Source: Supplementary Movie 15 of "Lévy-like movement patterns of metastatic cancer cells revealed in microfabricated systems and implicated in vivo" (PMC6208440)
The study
The authors film metastatic and non-metastatic cancer cells on narrow adhesive lines, where a cell can only go left or right, and analyse displacement and the time spent moving in one direction before reversing. They also test inhibitors of actin regulators and film tumours in mice.

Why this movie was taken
It is one of three long recordings (Movies 13-15) of single invasive MDA-MB-231 human breast cancer cells; no inhibitor is mentioned. The cell line is inferred from the description of Movie 13 and the shared methods. Cells are labelled with CellTracker Green CMFDA and sit on a laminin-coated line 20 µm wide, on a dark background. Confocal microscope, 10x objective, one frame every 5 min; printed clock 0:00:00 to 25:30:00. Single panel, one horizontal strip. The display colour follows the bar "Velocity X", from -0.086 (blue) to 0.070 (red), units not printed; what the thin line drawn near the cell in later frames means is not stated. Scale bar 50 µm.

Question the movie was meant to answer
How does a single cell move along the line over many hours, in which directions, how far, and when does it reverse?

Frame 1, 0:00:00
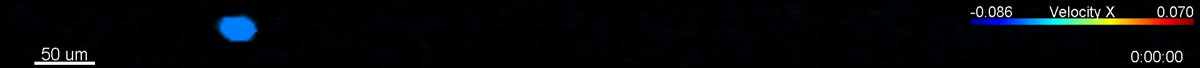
A single MDA-MB-231 breast cancer cell sits alone on a laminin track about as wide as the cell itself, so it can travel only one way or the other. Such cells normally grip laminin through integrins. Rac and Arp2/3 drive branched actin growth at the leading edge, while myosin II contracts and frees the rear. Direction depends on one end staying dominant as the front; a reversal needs that front to collapse and the opposite end to take over. With no neighbours or visible obstacles, how long the cell keeps a direction should mostly reflect its own polarity machinery, which this recording follows for a day.

At this moment the cell is compact, roughly 30 µm long and 20 µm across, filling the track's width with only slight elongation along it and no visible protrusion or tail. It is therefore either weakly spread or not strongly polarised in shape. CMFDA is trapped throughout the cytoplasm and reports cell volume, so a thin lamellipodium could be too dim to see here. A single frame cannot show displacement, and the tint of the cell body cannot safely be read as its present velocity, so whether it is already migrating is open. Open track lies on both sides, far more of it to the right.

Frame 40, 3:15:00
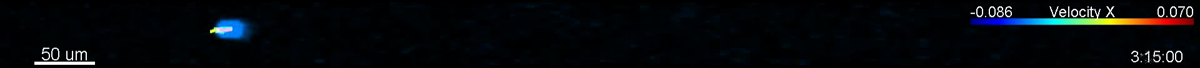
The cell has no lasting front yet: it shuttles over about 20 µm of laminin for three hours. Its body moves about 20 µm left in the first 40 min, with a small protrusion leading, rests there until 1:00, then returns about 15 µm right by 1:30. Four more leftward excursions follow, near 1:45, 2:10, 2:45 and 3:05, each undone within 10-20 min. Net displacement at 3:15 is only about 5 µm left.

Between 1:30 and 2:20 the cell is stretched to 45-50 µm, often broad at one end and tapered at the other, as expected if one end advances while the other stays attached. Afterwards it draws in to about 30 µm and covers less laminin, so it has probably loosened its grip. At 3:05-3:10 thin processes reach out from both ends; by 3:15 the left end has retracted, the body has moved almost 20 µm right, and dim cytoplasm lies ahead of it, probably a thin new front.

Two weak ends that protrude by turns, each held back by the other's adhesion and by contractility, would fit, but neither protrusive signalling nor contractility is labelled. The thin line drawn at the cell looks like its recent track.

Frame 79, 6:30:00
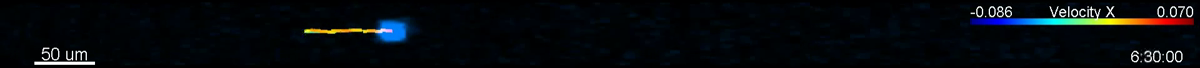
The cell turns its reversal into a sustained run to the right, so the new front is now holding. It travels about 135 µm in 3 h 15 min, roughly 40 µm/h, at 40-50 µm/h until 4:50. Between 4:50 and 5:25 it gains only a few micrometres: the body steps back about 15 µm between 5:05 and 5:15, and the trailing line doubles back and changes to its negative-velocity coding. The run then resumes at just over 50 µm/h.

The retreat does not become a lasting reversal. Faint cytoplasm fringes the left end during it, so a rival front may have started there before the right end recovered. Alternatively, a retracting protrusion may simply have let the body recoil. The cell stays compact, without a drawn-out tail, and has faint cytoplasm ahead at times, so its rear probably releases laminin about as fast as its front advances. Sustained Rac and Arp2/3 activity at the right end, with contractility behind, would fit, though neither is labelled.

The line's growth and shortening confirm that it records recent movement, about the last 100 minutes.

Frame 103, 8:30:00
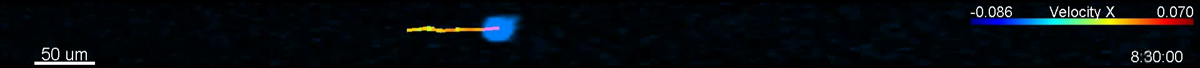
The cell stays committed to its rightward front but advances unevenly, covering about 88 µm in 2 h (about 44 µm/h) without a lasting reversal. It moves at roughly 40 µm/h until 7:05, then steps back about 10 µm by 7:15, which its track marks with a stretch in the negative-velocity coding. A smaller slip of about 6 µm follows at 7:35, so net progress until 7:50 is only about 10 µm. The cell then recovers and surges about 35 µm between 8:10 and 8:30, its fastest stretch so far. As at 5:15, the front loses ground but the opposite end does not take over.

As the slow phase ends the body shortens from about 35 to 25 µm and rounds. By 8:10 faint cytoplasm again extends ahead, and after the surge a small protrusion points forward from one corner. Renewed Rac- and Arp2/3-driven protrusion, gripping fresh laminin before contraction pulls the body along, would fit. Sudden release of rear adhesions could also add speed, although no stretched tail appears beforehand. Apart from these brief retreats, the rightward run has now lasted over five hours and covered about 220 µm.

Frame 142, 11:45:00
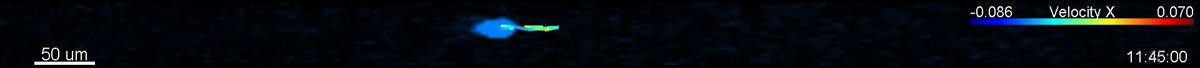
The cell ends its long rightward run and reverses, finishing within a few micrometres of where it was at 8:30. Its right front first carries it about 50 µm further by 9:45, interrupted soon after 8:30 by a leftward step of roughly 10 µm. For the next 90 min neither end wins. The body slips back 10-14 µm at 9:50, 10:10 and 10:25, and after the first two it returns almost to its furthest point, at 10:00 and 10:20. Only after 10:25 do the rightward recoveries fall short. From 11:15 the cell travels about 35 µm left by 11:45, over 60 µm/h, with one short backward step.

Faint cytoplasm trails on the left during the first slips and reaches further left at 10:40, and by 11:10 the right end has narrowed like a rear. At 11:20 the cell stretches to about 50 µm toward the left, then shortens as the right end lets go. Arp2/3-driven protrusion probably built up on the left while contractility drew in the old front, though neither is labelled. With no visible obstacle, the switch looks spontaneous, but an unseen defect in the laminin cannot be excluded.

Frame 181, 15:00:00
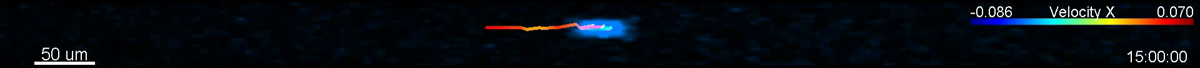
The cell abandons its leftward run and reverses again, then makes its fastest advance so far. It first travels about 39 µm left by 12:20 (about 65 µm/h), with a small protrusion ahead, but turns at 12:25. It regains about 40 µm by 13:00, then slips back about 20 µm by 13:15 with dim cytoplasm on the left, so the new right front nearly fails. By 13:20 the body is compact and moving right again, and it then covers about 75 µm in 35 min (near 130 µm/h), crossing the place where its first long run ended. That crossing argues against a fixed laminin defect having caused the earlier reversal.

Loosened adhesion after rounding, followed by a strong new right front, could explain the burst, though neither is labelled. By 13:55 the body is broad across the track. It reaches about 30 µm further by 14:30, after one step back of about 11 µm. It then retreats about 26 µm by 14:45 and regains about 19 µm in the next 5 min. By 15:00 it has stretched to roughly 50 µm, with dim cytoplasm at both ends. Both ends are therefore competing again, and no lasting reversal has followed.

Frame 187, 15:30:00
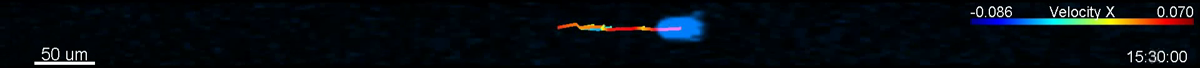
The cell settles the contest in favour of its right end: the body advances about 65 µm in 30 min (near 130 µm/h), matching its earlier burst. It does so in two surges. After almost no movement until 15:05, the rear jumps about 28 µm forward by 15:10 while the front gains only about 16 µm, so the stretched cell shortens to about 40 µm. It slows, and at 15:20 the front stalls while the rear tapers back and the cell lengthens again to about 55 µm. By 15:30 the rear has pulled in and the body has moved some 30 µm further, compact with a broad front.

Each surge therefore follows a stretched state, which suggests that left-side adhesions let go and stored tension, probably with myosin II contraction, drew the body toward a well-gripped right end. Front advance between 15:20 and 15:30 shows that protrusion also contributes. Adhesion and contractility remain unlabelled.

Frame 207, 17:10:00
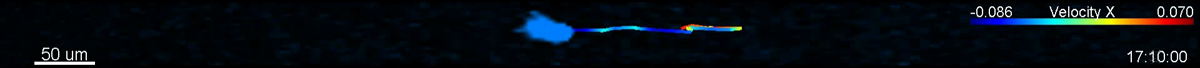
The cell carries its right front only briefly further, then reverses into its fastest run yet. It advances about 25 µm by 15:45 and another 25 µm by 15:55, where it turns; by 16:05 the body is back at its 15:45 position. This handover is far quicker than the 90-min contest before 11:15, so the right end's earlier win was short-lived.

Faint cytoplasm fringes the left end at 16:05, probably a new front. The cell moves left until 16:10, then stalls for 20 min with its right end fixed in place. During this stall it stretches from about 45 to 70 µm as a dim, lobed front spreads left. The right end then lets go, jumping almost 30 µm by 16:35 and as far again by 16:40, while the cell shortens to about 45 µm. From 16:30 to 17:10 the body covers about 120 µm (near 180 µm/h), with short pauses at 16:45 and 17:00 and renewed stretching between. The sequence suggests that the old front clung as a rear until tension or contractility freed it, while continued left-side protrusion sustained the run. Neither process is labelled. The cell ends about 110 µm left of its 15:30 position.

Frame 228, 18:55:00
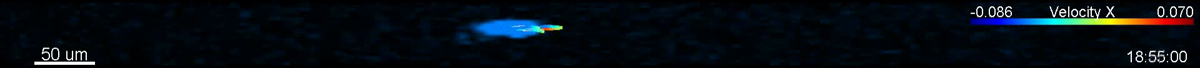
The cell loses its fast leftward run and begins shuttling back and forth over a short stretch of laminin, so neither end now stays dominant. It travels about 13 µm more to the left by 17:20, but by 17:30 the body lies about 12 µm right of its 17:10 position, with dim cytoplasm on the right. It then moves about 40 µm left by 17:45, and swings of 20-25 µm follow: right by 18:05, left by 18:20, right by 18:45, then left again by 18:55. Net movement is only about 35 µm left, so the left-side protrusion that drove the run did not last.

The first swings carry both ends together, so the whole cell changes direction. From 18:10 to 18:30 the right end instead stays almost fixed while the left end creeps out, stretching the cell from about 55 to 80 µm and tapering both ends. By 18:40 the left end has let go and jumped back about 25 µm. The two ends therefore seem to pull against each other until one loses its grip, though adhesion and contractility are unlabelled. Dim cytoplasm at the left end at 18:50-18:55 hints at another leftward attempt.

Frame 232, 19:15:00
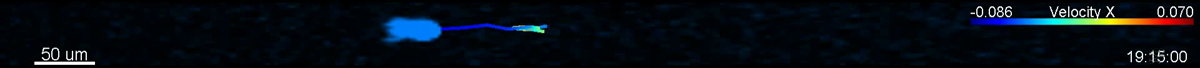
The cell breaks out of its shuttling and runs left at the fastest pace so far, about 80 µm in 20 min (near 240 µm/h). The leftward attempt hinted at by dim cytoplasm at 18:55 has therefore become a real run, with no reversal yet.

The rear moves first: by 19:00 it has jumped about 27 µm while the front gains roughly 10 µm, shortening the cell from about 57 to 41 µm. The old right end probably lost its grip, letting stored tension and myosin II contraction pull it in. The front then advances about 25 µm by 19:05 against roughly 13 µm for the rear, with dim, uneven cytoplasm ahead, probably a thin protrusion. By 19:15 both ends move at similar rates and the rear is rounded, with no trailing tail.

Recoil could explain the first jump but not the continued front advance. Left-side protrusion, probably Rac- and Arp2/3-driven, now seems matched to rear release, although adhesion, contractility and Rac remain unlabelled.

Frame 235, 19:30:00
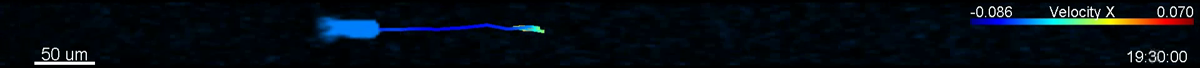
The cell keeps its left front dominant and holds nearly the same pace, covering about 54 µm in 15 min (roughly 215 µm/h). Unlike its earlier bursts, this run no longer depends on stretching and then snapping in the rear. Each 5 min step is about 16-20 µm, with no stall or backward step, and the front and rear gain almost equal distances. The rear stays blunt and tailless, so right-side adhesions probably release as fast as new grip forms on the left.

Dim cytoplasm persists at the left end throughout, dividing into two lobes around a central notch by 19:20, then pushing ahead at 19:25. By 19:30 this front flares wider than the body, which has narrowed and lengthened slightly to about 50 µm. A thin, continually renewed lamellipodium, probably driven by Rac and Arp2/3, fits better than recoil, which should fade as the cell shortened. The notch may mean the front protrudes more strongly near the laminin's edges, but actin is unlabelled.

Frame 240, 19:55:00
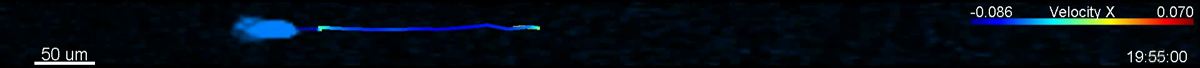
The cell's left front falters for about 10 minutes, then recovers and drives its largest single step so far, so the leftward run survives with about 70 µm gained in 25 min. The front first advances about 16 µm by 19:35, then gains only a few micrometres by 19:40 while the rear keeps closing in, shortening the cell from about 51 to 38 µm. By 19:45 the faint cytoplasm ahead has gone, the left end is blunt, and the rear has slipped back about 6 µm. The front probably collapsed briefly, but the right end did not take over.

By 19:50 renewed protrusion has stretched the cell to about 65 µm over a nearly stationary rear. The rear then jumps about 43 µm and the front about 33 µm by 19:55. Fresh grip on the left, followed by adhesion release and myosin II contraction, would fit, though none is labelled. My 19:30 suggestion that the run no longer relied on stretch and release therefore held only briefly. The lobed left front again suggests active protrusion.

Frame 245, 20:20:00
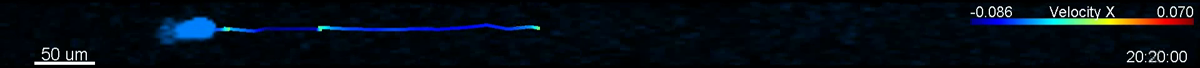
The cell's left front falters and recovers a second time, so the leftward run survives and gains about 65 µm in 25 min (near 155 µm/h). The cell advances about 16 µm by 20:00, behind a dim front forked along the track's edges. The rear then moves about 25 µm against 15 µm for the front, shortening the body to about 43 µm by 20:05. By 20:10 the lobed front has gone, the body has rounded and slipped back several micrometres, and faint cytoplasm fringes the right end, perhaps an abortive rival front.

By 20:15 a ragged left front has regrown and stretched the cell to about 55 µm; both ends then surge, the rear slightly more. This repeats the 19:45 sequence about 25 min later and 80 µm further on, with both pauses marked in the track. Front collapse may follow rapid shortening, perhaps through contractility or membrane slackening, before Rac-driven protrusion rebuilds on the same side. Two cycles do not establish a rhythm, and none of these activities is labelled.

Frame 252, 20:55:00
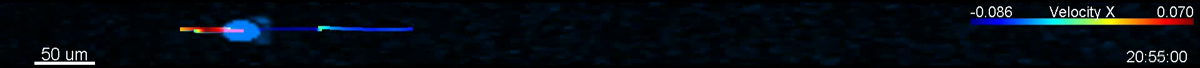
The cell finally loses its long leftward run and contests direction again, ending about 40 µm right of its 20:20 position. It advances about 13 µm more by 20:25, but its dim left front has thinned. By 20:30 the body has moved back about 20 µm, with faint cytoplasm now on the right, and by 20:35 about 40 µm. This first rightward bid stops there: by 20:40 the cell is stretched to over 60 µm with a tapered right end, and by 20:45 it has swung about 30 µm left behind a regrown lobed front. That front is gone by 20:50. The left end then jumps nearly 40 µm and the right end over 20 µm by 20:55, leaving a compact cell with dim, lobed cytoplasm on the right.

The right end, only hinted at by the fringe at 20:10, now competes successfully, probably through Arp2/3-driven protrusion, while left adhesions release under myosin II contraction; all are unlabelled. The two leftward attempts ended within about 15 µm of each other, so a local laminin defect is possible. One jump does not yet make a lasting rightward run.

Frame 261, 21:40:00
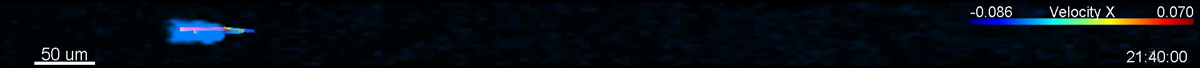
The cell loses its rightward bid within 5 min and shuttles over about 40 µm of laminin, with neither end staying dominant. Dim cytoplasm appears on the left at 21:00, and the body moves about 37 µm left by 21:10. By 21:20 a lobed protrusion has formed on the right and stretched the cell to about 55 µm. The left end then draws in and the body returns almost to its 20:55 position by 21:25, stalling there until 21:30. By 21:40 it is about 36 µm left again (near 215 µm/h), with a broad, uneven left front.

Each front seems able to form quickly but not to last, perhaps because contractility or delayed inhibition follows protrusion; none is labelled. The left turning points remain close together, so a laminin defect there is still possible. The right turning points lie close to where the leftward run paused at 20:10, and the cell also shuttled over part of this stretch in its first three hours. Uneven laminin here could therefore favour turning, although the cell has crossed it in both directions. Swings about 25-30 min apart suggest oscillating polarity, though too few to establish a rhythm.

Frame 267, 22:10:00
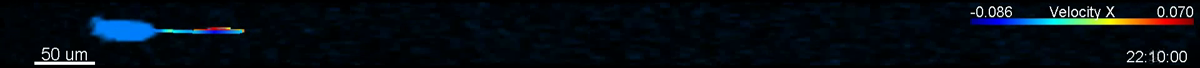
The cell breaks out of its shuttling and commits to the left again, gaining about 60 µm in 30 min and ending roughly 45-50 µm beyond its earlier left turning points. That crossing argues against an impassable laminin defect there, though a weakly adhesive patch could still slow the cell.

The run survives one challenge. The body moves about 25 µm left by 21:50 and shortens to about 43 µm. By 21:55 the right end has pushed back about 14 µm with faint cytoplasm at its edge, while the left front barely moves, so the cell stretches to about 55 µm. This rival front fails: the right end draws in by 22:00 as a notched, lobed protrusion grows on the left. Both ends then advance about 15 µm per 5 min (near 185 µm/h) at almost constant length, so rear release now matches protrusion.

Persistent Rac and Arp2/3 activity on the left, with myosin II retracting the tapered rear, would fit, but none is labelled. The earlier 25-30 min swings therefore look less like a fixed rhythm.

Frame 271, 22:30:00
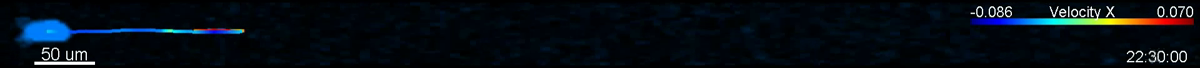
The cell holds its left front without a stall or backward step, covering about 65 µm in 20 min (near 200 µm/h), and both ends move left at every step. Its track stays smooth, with none of the doubling back seen during the shuttling.

Front and rear advance in alternation. By 22:15 the rear moves about 21 µm against 11 µm for the front, shortening the cell from about 55 to 45 µm. By 22:20 the front gains about 21 µm against 12 µm behind, restoring the length; both then move about 15 µm, before the rear leads again by 22:30. My 22:10 view that rear release matches protrusion therefore holds only on average.

Dim, lobed cytoplasm persists on the left, first notched, then biased toward one track edge. By 22:20-22:25 a waist separates this broad front from a bulkier rear, perhaps holding the nucleus. Rac-driven protrusion probably grips first and myosin II then draws the rear in, though none is labelled. Unlike at 19:45 and 20:10, shortening does not collapse the front, so contraction alone does not end a run.

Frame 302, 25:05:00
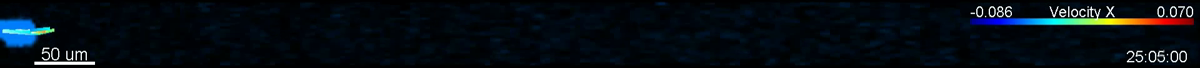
The cell loses its smooth leftward run and shuttles again, now confined to the left limit of the field. Its left front bulges ahead and the cell stretches to about 60 µm by 22:35. The right end then jumps almost 30 µm left by 22:40, and the front reaches the field edge. After a short rebound, a compact, broad body lies there at 22:55-23:00. The cell next makes its largest escape attempt: its right end advances almost 50 µm by 23:30, stretching the cell to nearly 70 µm and drawing the left end out of the edge, but it is back by 23:45-23:55. A second attempt behind a dim, lobed protrusion reaches almost as far by 24:30 and fails by 24:40. A weaker one near 24:55 is lost by 25:05.

The right end thus builds repeated fronts, each failing from a stretched state, as if new grip there cannot hold against adhesion and contractility at the other end; none is labelled. Part of the cell is out of view at several times, so left turning points and lengths are uncertain. The laminin line may also end nearby: on 20 µm lanes, MDA-MB-231 cells lose their leading edge at the lane end and later repolarise away from it (PMC7153896).

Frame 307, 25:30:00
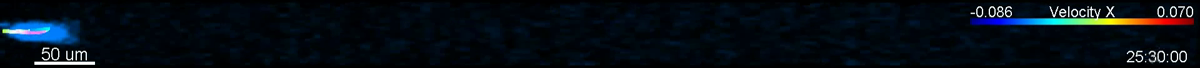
The cell turns away from the left again and is building a right front as the recording ends. Its right end advances about 10-15 µm by 25:15, with dim cytoplasm ahead, but slips back several micrometres by 25:20 while an irregular bulge forms at the left end: a brief contest that neither side wins. By 25:25 a faint, lobed protrusion spreads right while the body moves little. By 25:30 bright cytoplasm fills that region, the right end has gained about 20 µm and the left end has thinned like a rear, stretching the cell to over 50 µm.

Rac- and Arp2/3-driven protrusion probably leads, with cytoplasm and adhesion following, though none is labelled. The body has drawn away from the field limit, but a dim strand still reaches it, so part of the rear may remain attached out of view. Earlier right fronts here failed at this stretched stage, so a lasting run is unproven. After 25.5 h the cell has gone more than 400 µm right and come back past its start to end about 165 µm left of it, its persistence varying from minutes to hours.

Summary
A single MDA-MB-231 cell on a narrow laminin line can only go forward or reverse. Its direction depends on which end protrudes, grips and stays dominant while the other releases. Arp2/3, Rac, adhesions and myosin II probably do this, but none is labelled.

The cell shuttled over about 20 µm for three hours, then ran right for about six and a half hours (roughly 270 µm by 9:45), mostly at 40-50 µm/h with retreats of 10-15 µm. After a 90-min contest it went left until 12:25, then right in bursts near 130 µm/h, with setbacks of 20-25 µm, peaking at 15:55. It reversed within 10 min and ran left at up to about 180 µm/h, after a 20-min stall with its rear pinned. Shuttling followed (17:20-18:55), then a fast leftward run of about 275 µm until 20:25, with two front collapses that recovered. It shuttled again until 21:40, ran left to 22:40, and turned repeatedly near the field's left limit. Many fast steps followed stretching and rear release; others kept nearly constant length. At 25:30 it was extending right, outcome unknown.

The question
The cell moves in both directions, as long runs separated by reversals and shuttling. It reached roughly 420 µm right of its start at 15:55 and ended about 165 µm left of it, so its total path far exceeds its net displacement. Persistence ranged from minutes to about six hours, if short retreats are not counted as reversals.

Lasting changes of direction came near 3:10, 10:20, 12:25 and 15:55, with clustered turns before 3:15, at 17:20-18:55, 20:25-21:40 and after 22:40. The frames at 0:00, 15:00, 19:15, 21:40 and 25:30 show the excursion and return.

The movie answers clearly for this cell until 22:30, but partly afterwards, when the field edge hides turns. One cell cannot establish typical persistence or the mechanism. In the paper's other recordings, the cell I saw with the Arp2/3 inhibitor stayed almost in place. A Rac1-inhibited cell still made a long run, and a myosin II-inhibited cell crossed its line and turned at the end. These single examples fit a larger role for Arp2/3 and myosin II than for Rac1 in setting run length.

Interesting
First, the cell sped up without persisting longer: about 270 µm took six and a half hours early and 1.5 hours late. Its spread area also rose, from about 550 to 900 µm², mostly between 13 and 16 h. In T cells, faster movement goes with straighter movement (PMC7237209). Growth through the cell cycle, firmer spreading or rising contractility could explain the change; no division was seen. The speed change is clear and the area change probable, because image background also rises slowly; the cause is unknown. Track many cells with a cell-cycle reporter and traction measurements.

Second, the front collapsed at 19:45 and 20:10, then regrew on the same side. Polarity may therefore outlast the protrusion. In neutrophils in channels, myosin II keeps a strong rear from becoming a front (PMC8595366), and something similar could act here; microtubules or adhesions could too. I am moderately sure of the recovery, unsure of memory. Image Rac activity and myosin II, and perturb microtubules during a collapse.

Third, shuttling alternated with runs, with some swings 25-30 min apart. Over the whole recording the steps show a slight excess near 25 min, absent from one other long recording of the same kind, but turns are spaced from 15 min to two hours, so this is at most a loose timescale. Competing fronts, or patchy laminin, could cause it; the turning zone at 20:25-21:30 overlaps the one used in the first three hours, yet the cell crossed it. Label the laminin, image faster and test for periodicity across many cells.

